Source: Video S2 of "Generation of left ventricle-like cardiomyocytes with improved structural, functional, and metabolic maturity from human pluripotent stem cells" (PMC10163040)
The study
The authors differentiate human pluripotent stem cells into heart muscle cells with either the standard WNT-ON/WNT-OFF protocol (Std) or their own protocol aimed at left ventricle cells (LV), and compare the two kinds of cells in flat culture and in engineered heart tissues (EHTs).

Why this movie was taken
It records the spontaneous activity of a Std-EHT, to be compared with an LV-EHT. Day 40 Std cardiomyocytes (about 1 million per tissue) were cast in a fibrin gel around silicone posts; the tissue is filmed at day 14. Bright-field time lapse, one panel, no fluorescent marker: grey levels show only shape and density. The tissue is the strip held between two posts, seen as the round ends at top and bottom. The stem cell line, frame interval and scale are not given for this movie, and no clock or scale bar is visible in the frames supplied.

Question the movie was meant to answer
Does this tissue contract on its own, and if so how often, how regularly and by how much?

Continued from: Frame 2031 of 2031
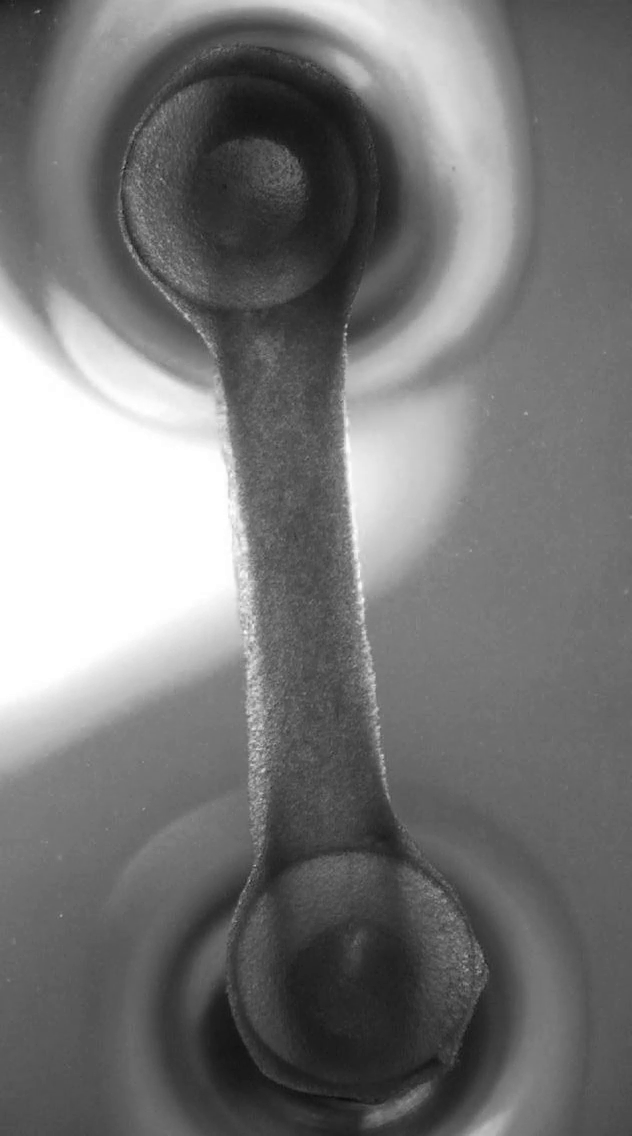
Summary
This tissue is a self-paced strip of human heart muscle working against two elastic posts. Some cells probably reach threshold through pacemaker currents or calcium release. Gap junctions spread the signal, calcium activates myosin and both posts bend inward, then recoil as calcium is cleared. Membrane voltage and calcium are not visible here.

The movie opens partway through a relaxation, with the strip still about 5% short (frames 1–31), followed by rest until about frame 76. The first complete twitch peaks near frames 97–105. After the opening relaxation there are 17 contractions, the last peaking near frame 1973, with no missed or extra beat and a mean cycle of 117 frames. The rate shows no trend. Each beat shortens the free strip by 7.3–7.6% (about 5% of the distance between post centres) and widens its middle by about 5–6%. The posts return to the same resting spacing every time. One beat, peaking near frame 1505, looks slower to relax, but repeated images there account for at least part of it. By frame 2031 the muscle is resting, its collars intact, with no visible fatigue or contracture.

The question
Yes, the tissue contracts on its own, provided it was unpaced as the background states. Regularity is answered clearly: upstrokes are about 109–122 frames apart, with a spread of about 3%. That is an upper limit, since a few repeated images show the recording is not perfectly even in time. Amplitude is answered in relative terms: shortening is about 7.4% and varies little from beat to beat. Compare rest at frame 2031 with peaks at frames 101 and 1973; frames 436 and 1526 are only 60–70% of the way to peak. Frequency is answered only in frames, about one beat per 117; beats per minute, micrometres and force need the frame interval, scale and post stiffness. The companion bright-field tissue, presumably LV, beats only twice in 1001 frames, about 544 frames apart. That would be four to five times slower if both were filmed at the same rate, which is not known, and it is one tissue each. Overall, the answer is partial.

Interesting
1. Shortening has a fast start and a slower approach to peak, and this repeats in the average of all 17 beats. It could reflect rising post load, waning calcium release or staggered activation, though both posts move together within the sampling. I am confident of the shape, but not of the cause. Calcium imaging with posts of different stiffness would test it.

2. Intervals vary by only a few percent without lasting drift. A single dominant pacemaker region is plausible, but coupled cells could share the role. I am confident of the regularity and unsure of its source. Optical mapping, with ivabradine to block the funny current or ryanodine to disturb calcium release, would help.

3. A bumpy, lighter fringe runs along the strip's flanks, especially one side, and moves with it. It could be a thinner cell layer or stromal cells outside the compact muscle. I am unsure, because edge lighting contributes. Sections stained for cardiac troponin T and vimentin would distinguish these.

